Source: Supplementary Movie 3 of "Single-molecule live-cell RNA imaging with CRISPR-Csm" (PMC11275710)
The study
The authors develop smLiveFISH, which labels unmodified endogenous mRNAs in living cells with a GFP-tagged, RNA-targeting CRISPR-Csm complex and many guide RNAs tiled along the transcript, and use it to follow single NOTCH2 and MAP1B mRNAs.

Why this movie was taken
It is the translation-inhibition experiment for MAP1B, which encodes a microtubule-associated protein. Live human U2OS cells carry plasmids for the Csm complex (without nuclear localisation signals) and for 48 guides against the MAP1B 3'UTR. They were incubated with 275 µM puromycin, which stops translation elongation and releases mRNA from the nascent polypeptide, for 60 min before imaging. Single greyscale panel, GFP channel, widefield 100× objective: small bright spots are read as labelled MAP1B mRNAs; Csm complex without guides gives only homogeneous signal. Recorded at 10 frames per second; the printed clock runs from 0.0 to 59.8 s. Scale bar 10 µm.

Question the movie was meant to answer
How do individual MAP1B mRNAs behave, and where in the cell, when translation is inhibited?

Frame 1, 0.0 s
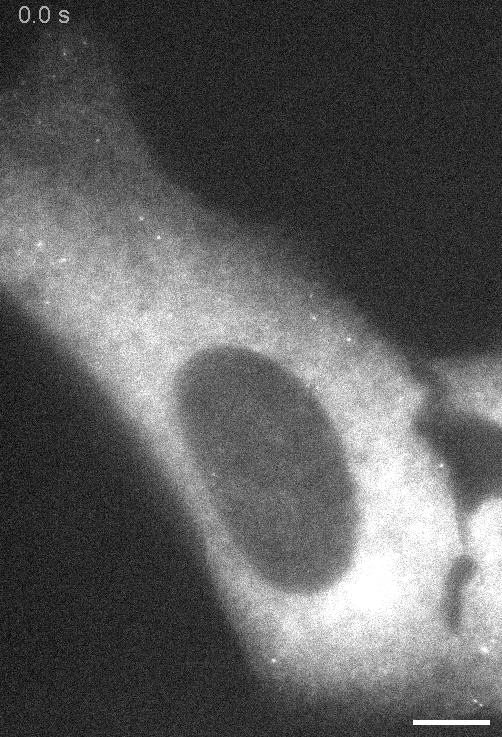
MAP1B mRNA is the molecule being followed here. It encodes a protein that binds and stabilises microtubules. After nuclear export, such an mRNA is normally read by several ribosomes at once, and its position could be set by the emerging protein, by motors acting on the RNA, or by diffusion and tethering. Puromycin separates these options: it ends nascent chains early and strips polysomes, so localisation or transport that persists does not need ongoing translation.

The guides bind the 3'UTR, which ribosomes do not traverse, so many GFP-Csm complexes can gather on one transcript whether or not it is translated. Unbound complex makes up the haze. Lacking nuclear localisation signals, it fills the cytoplasm and leaves the oval nucleus dark, so nuclear MAP1B RNA would largely be missed.

After an hour in puromycin, the cell is still spread and elongated, with an intact nucleus. Its labelled mRNAs are sparse, mostly separate spots, scattered through the cytoplasm, along the margins and out in the thin extension, with no large cluster. Few show beside the nucleus, but the intense haze of the thicker cytoplasm could hide them there. Brighter spots may hold more than one mRNA. One frame cannot show which are moving.

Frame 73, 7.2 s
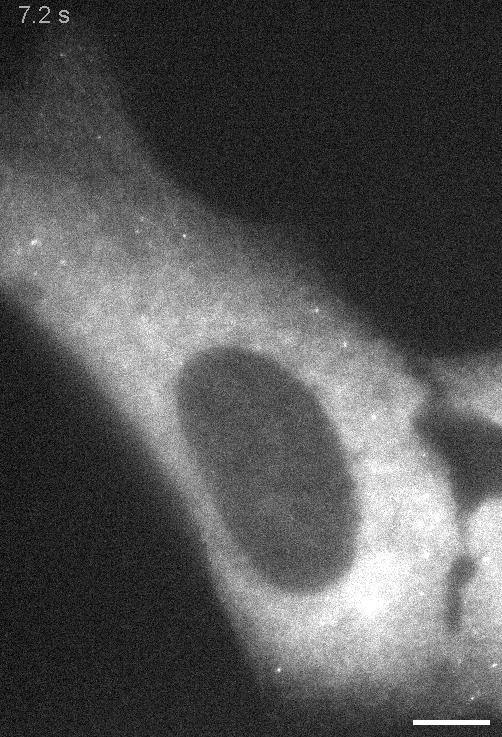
Individual MAP1B mRNAs are mobile with elongation blocked, but unequally so, and I see no sustained one-way run in the samples I can follow. The mRNA at the lower margin of the cell moves about 2 µm within the first 1.2 s, then doubles back and ends only about 1.5 µm from its start. One on the upper margin above the nucleus strays about 2.5 µm and returns to about 1 µm from where it began. Others, including one at the base of the extension and a pair in the cytoplasm further along it, barely shift, although a second mRNA at that base shifts about 2 µm in the first second or so.

Back-and-forth motion fits diffusion in crowded cytoplasm: the lower-margin mRNA spreads as a random walker would, at roughly 0.2 µm²/s. The nearly stationary mRNAs are probably held by cytoskeleton, membranes or RNA granules. If puromycin worked fully, neither state needs an emerging protein, but without untreated cells I cannot say whether ribosome loss changed mobility.

The mRNA at the right margin slides along the edge, then dims from about 3.3 s as it moves inward and fades by about 6 s. Leaving focus over thicker cytoplasm explains this better than decay. No cluster forms.

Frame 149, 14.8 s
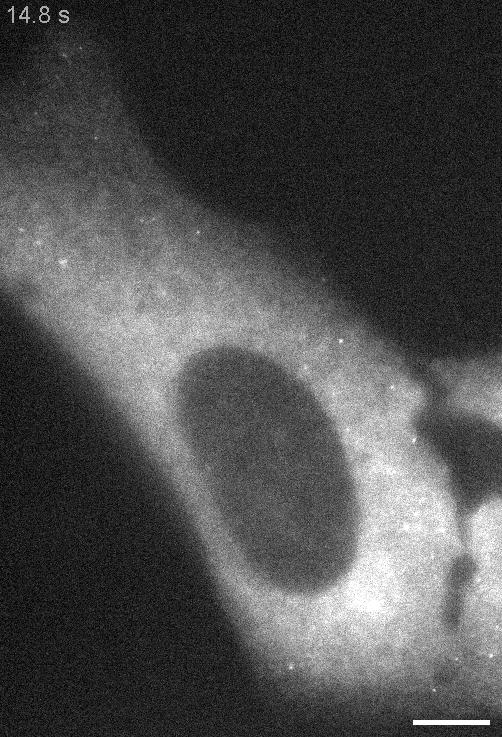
Most MAP1B mRNAs still wander or stay put without ribosome-driven synthesis, but one now leaves its neighbourhood. The upper-margin mRNA that had been wandering above the nucleus sets off at about 11 s and travels roughly 5 µm along the margin toward the extension by 14.8 s, at about 1.3 µm/s. It can be followed without a break, so this is one mRNA. A motor pulling it along a microtubule is the likelier cause, though a single short run leaves some room for diffusion.

At the base of the extension, two neighbours differ: one remains within about 1 µm, as tethering would produce, while a second, nearer the nucleus, wanders and shifts again by 1-2 µm between 13.5 and 14.8 s. The lower-margin mRNA again reverses, ending about 1.6 µm away. Two further along the extension keep their positions while their brightness changes, also consistent with tethering.

Spots also appear intermittently at the margin facing the neighbouring cell, so mRNAs there probably move through focus. Several blurred bright spots now stand out beside the nucleus as the haze dims, so the perinuclear cytoplasm may hold more mRNA than first apparent; granules or grouped transcripts are possible.

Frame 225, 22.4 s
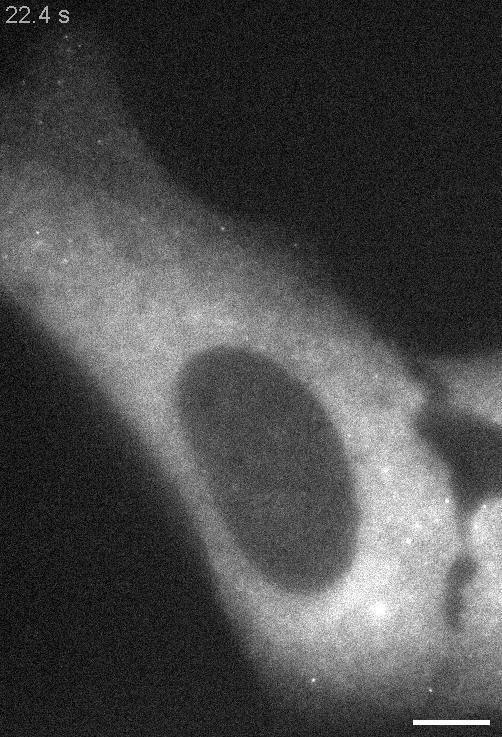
MAP1B mRNAs now show stop-and-go motion, and one continues a probable transport run. The upper-margin mRNA travels about 6 µm toward the extension in 7.6 s. It pauses almost completely from about 16 to 19 s, then proceeds at a little over 1 µm/s, never visibly reversing. Abrupt switching between standstill and steady advance is what a motor gripping and releasing a microtubule would give, and it would not need a nascent chain. Motor and track are inferred, since neither is labelled.

The mobile mRNA at the base of the extension moves the opposite way, about 3 µm toward the nucleus, then stays nearly still from 18.6 s, while its tethered neighbour there has not moved. The lower-margin mRNA likewise shifts about 3 µm and then settles nearby. Both movers probably switch from free movement to transient binding or caging.

Beside the nucleus, one spot holds its place throughout, and a larger bright body stays put below the nucleus and stands out more sharply. These could be RNA granules or Csm aggregates. The haze over the larger body was at the display ceiling earlier and has dimmed, so its emergence is not evidence of growth.

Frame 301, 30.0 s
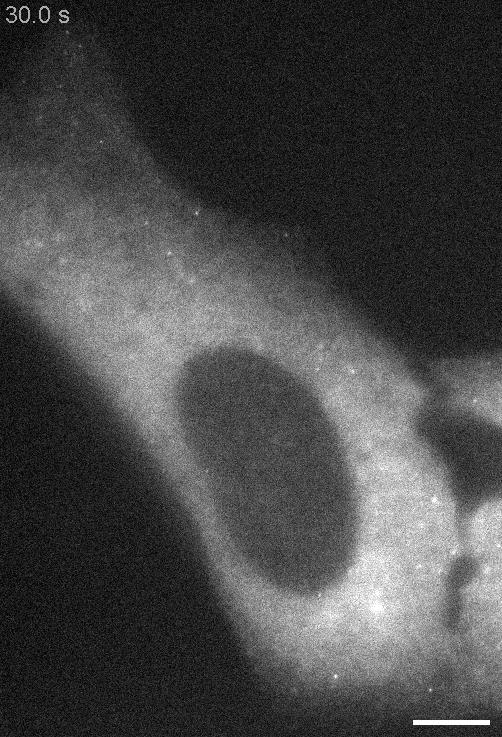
The MAP1B mRNA on the upper margin reverses. It continues toward the extension for about 5.5 µm until 26.5 s at about 1.4 µm/s, halts for a second, then goes back along the same path from 27.5 s, about 4 µm by 30.0 s, at about 1.5 µm/s. The retreat is as straight and even as the advance, which diffusion confined to the thin margin would not produce. Motors of opposite polarity pulling it both ways along microtubules, or a switch to an oppositely oriented microtubule, fit better.

Pauses of seconds continue without ribosome-driven synthesis. The mobile mRNA at the base of the extension stays put until 26.2 s, shifts about 3.5 µm back toward the extension by 28.7 s, then stops again. The lower-margin mRNA jumps about 2-2.5 µm, lingers for several seconds, then moves off. Such pauses suggest weak, reversible binding or caging. One neighbour on that margin never moves, and neither does the tethered mRNA at the base of the extension, so some are held longer.

The large body below the nucleus also persists, while smaller perinuclear spots come and go, probably through focus. No MAP1B cluster assembles.

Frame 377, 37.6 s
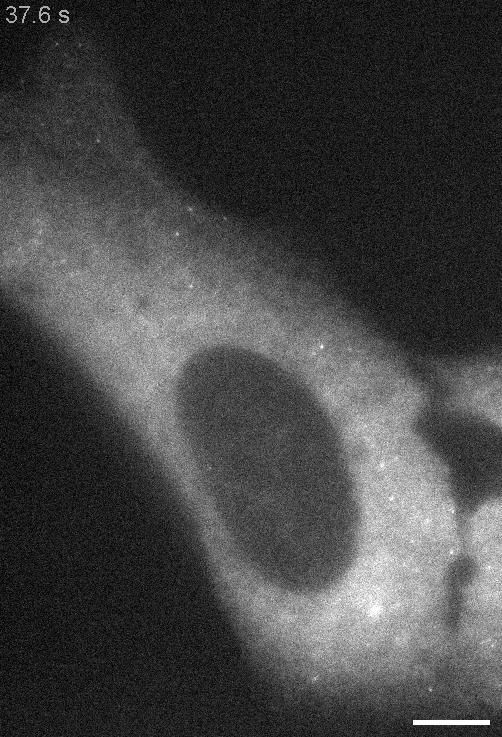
The MAP1B mRNA on the upper margin now makes its strongest run so far. It ends its retreat at about 30.6 s, stands still for nearly two seconds, then from 32.3 s heads toward the extension again, covering about 9 µm by 37.6 s. Its pace is nearly even, roughly 2 µm/s until 36.9 s, followed by a pause of under a second. Advance, halt, even retreat, halt and faster advance by one continuously traceable mRNA are hard to get from diffusion and suit motors that switch, or detach and rebind. If puromycin worked fully, this motion needs no nascent chain; the motor and its track remain inferred.

Other mRNAs are held instead. The mobile one at the base of the extension stays within about 1 µm, and a spot between the nucleus and the neighbouring cell barely moves from 31.3 s onward. The lower-margin mRNA shifts about 2.5-3 µm by 32.5 s, then lingers, again suggesting transient caging or binding. The large body below the nucleus stays put.

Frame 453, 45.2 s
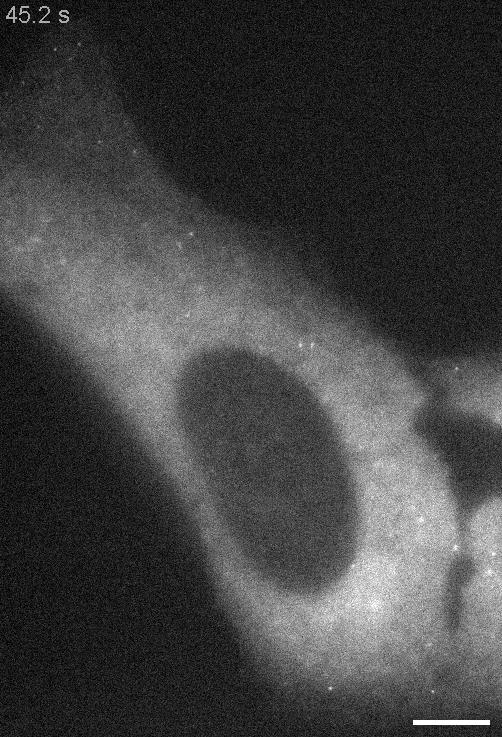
Motor transport is now the best reading of the upper-margin MAP1B mRNA. It follows the curved margin into the extension for about 14 µm in 7.6 s without reversing, at a steady pace of about 1.9 µm/s, and stays traceable throughout. Diffusion does not give such persistence; a motor on microtubules is probable, and the outward direction would suit a kinesin. In other cells, the kinesin KIF1C carries reporter mRNAs with a Net1 3'UTR outward over 22 µm on average at 2.6 µm/s (PMC8594469), a comparable scale, though nothing here identifies the motor. If puromycin worked fully, ribosomes need not power or guide this run.

A bright spot above the nucleus resolves into two by 41.4 s, which then stay about 1.5-2 µm apart. Two mRNAs may have separated, or a second may have entered focus.

The bright spot between nucleus and neighbouring cell holds until about 43 s and then dims, while weak signal stays at the same place; it probably slips out of focus rather than leaving. At the base of the extension, the mobile mRNA drifts about 3 µm inward. The lower-margin mRNA shifts about 2 µm, then lingers.

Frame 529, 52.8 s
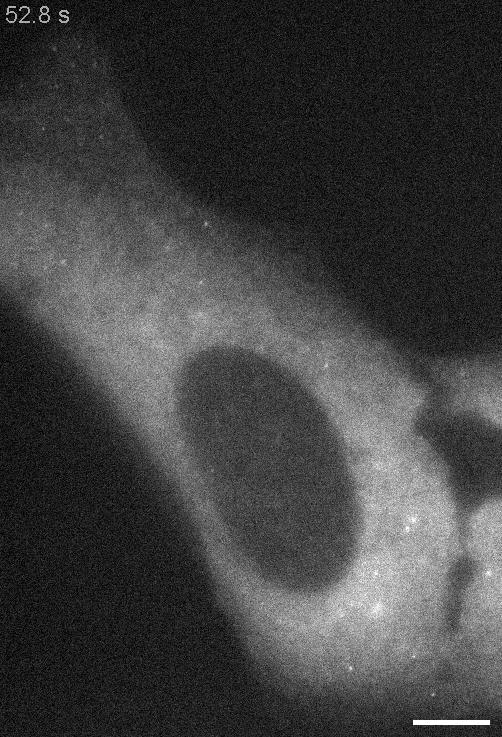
The running MAP1B mRNA goes on into the extension: it covers about 12 µm more along the margin between 45.2 and 52.2 s, at about 1.7 µm/s, then stops just short of the extension's tip. From 32.3 s it has advanced some 34 µm with only brief pauses and no reversal, which confirms sustained transport as far as motion alone can.

The two mRNAs above the nucleus drift to over 2 µm apart, close to about 1 µm or less near 47 s, and by 52 s lie some 2.5 µm apart again. Their earlier spacing was therefore not a fixed link; independent movers passing close by fits better.

A similar encounter occurs at the base of the extension. A second mRNA comes up to the mobile one, the two overlap from about 47.4 to 48.2 s, and they part toward and away from the margin, so which is which cannot be told. Neither encounter lasts. The lower-margin mRNA lingers until 47.7 s, then moves nearly 4 µm in total.

Between nucleus and neighbouring cell, a perinuclear body that drifts only about 1 µm becomes about twice as bright against its surroundings by 48 s and stays so. Smaller spots appear within about 2 µm of it, one seeming to touch it near 47.6 s. RNA may be joining a granule, but the brightening starts before that contact, and a shift into focus would look alike. The large body below the nucleus also persists.

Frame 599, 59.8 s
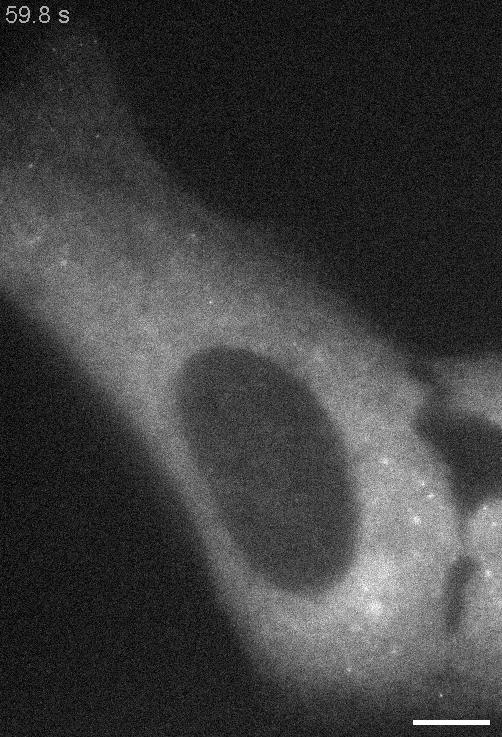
The running MAP1B mRNA reaches the tip of the extension and is held there. After about a second's halt it moves again from 53.5 s, covers nearly 3 µm at about 1.8 µm/s, and from about 55 s stays within a few tenths of a micrometre until the end, about 2-3 µm from two mRNAs already at the tip. The switch from run to standstill suggests that the track ended or that the mRNA was anchored; five seconds cannot tell lasting anchoring from another pause.

Elsewhere holding and local movement alternate. On the nuclear flank two mRNAs stay about 3 µm apart until 56.3 s, then draw within about 1 µm near 58.5 s. The outer mRNA at the base of the extension drifts about 2.4 µm back inward between 55.1 and 57.5 s. One in the extension and one in the neighbouring cell scarcely move, so some mRNAs are probably anchored.

Between nucleus and neighbouring cell, the perinuclear body stays within about 0.5 µm while a smaller spot appears on different sides of it, 1-2 µm away, and is intermittently absent. That favours brief encounters or shared confinement over stable docking, though focus changes or different mRNAs could explain it.

If puromycin worked fully, these mRNAs need no nascent chain to be held, to wander or, in one case, to travel probably by motor to the cell's edge. Without untreated cells, translation's influence on how often each occurs remains unknown.

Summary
MAP1B mRNAs carry GFP-Csm on their untranslated 3' end, so they stay visible after puromycin strips ribosomes. An hour into treatment, most of the sparse, scattered mRNAs either wander locally or are held. The mRNA at the lower margin repeatedly shifts by 1.5-4 µm, reverses or lingers, as expected for diffusion interrupted by weak binding or caging. One in the extension stays within about 1 µm in every frame for the whole minute, so it is probably tethered.

One mRNA on the upper margin behaves differently and can be followed as a single spot throughout. It wanders above the nucleus until about 11 s, advances with pauses, retreats at 27.5-30.6 s, then from 32.3 s runs some 34 µm into the extension at about 1.7-2 µm/s. By 55 s it is at the tip, some 47 µm from where it set off, and stays there. Motors on microtubules are the likeliest cause.

Beside and below the nucleus, larger bodies persist. They stand out more as the saturated haze dims, probably by bleaching, so emergence alone is not growth; only the body between nucleus and neighbouring cell really brightens, about twofold at 44-48 s.

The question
The movie answers partly. With translation inhibited, individual MAP1B mRNAs remain in the cytoplasm, including the margins and extension; most wander locally or are held, and one undergoes long-range outward transport and stops at the cell's tip. If puromycin worked fully, none of these states needs a nascent chain or ongoing translation.

The movie cannot show whether inhibition changed speed, location or the frequency of each state: it lacks untreated cells, a translation readout and the period before drug. The companion movie of one untreated cell (Supplementary Movie 2) also shows directed runs, at up to about 2 µm/s, so transport itself is not a product of the drug; one cell of each kind cannot establish a difference in frequency. Nuclear and dim perinuclear mRNAs may be missed.

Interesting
1. The upper-margin mRNA pauses, reverses, runs outward and stops at the tip. Opposing motors, or detachment and rebinding, could explain the reversal, and track end or anchoring the arrest. I am confident of one identity and of directed transport, not of the motor. Labelled microtubules, plus nocodazole or depletion of kinesins such as KIF1C, which carries other mRNAs to protrusions (PMC8594469), would test it.

2. Tethered and mobile mRNAs sit side by side: at the base of the extension one stays within about 1 µm for at least 38 s while its neighbour roams several micrometres. The hold is therefore specific to a molecule or site, not to that whole region. I am fairly confident of the contrast, not of the anchor. ER and actin markers, and latrunculin, could identify it.

3. One perinuclear body brightens while smaller spots visit it. It may be a granule receiving ribosome-free mRNA, a Csm aggregate, or a body shifting into focus. The authors label granule formation in another puromycin-treated cell (Supplementary Movie 4). Confidence is low for each reading. A DDX6 marker, MAP1B FISH with independent probes, focal stacks, non-targeting guides and untreated cells would help.

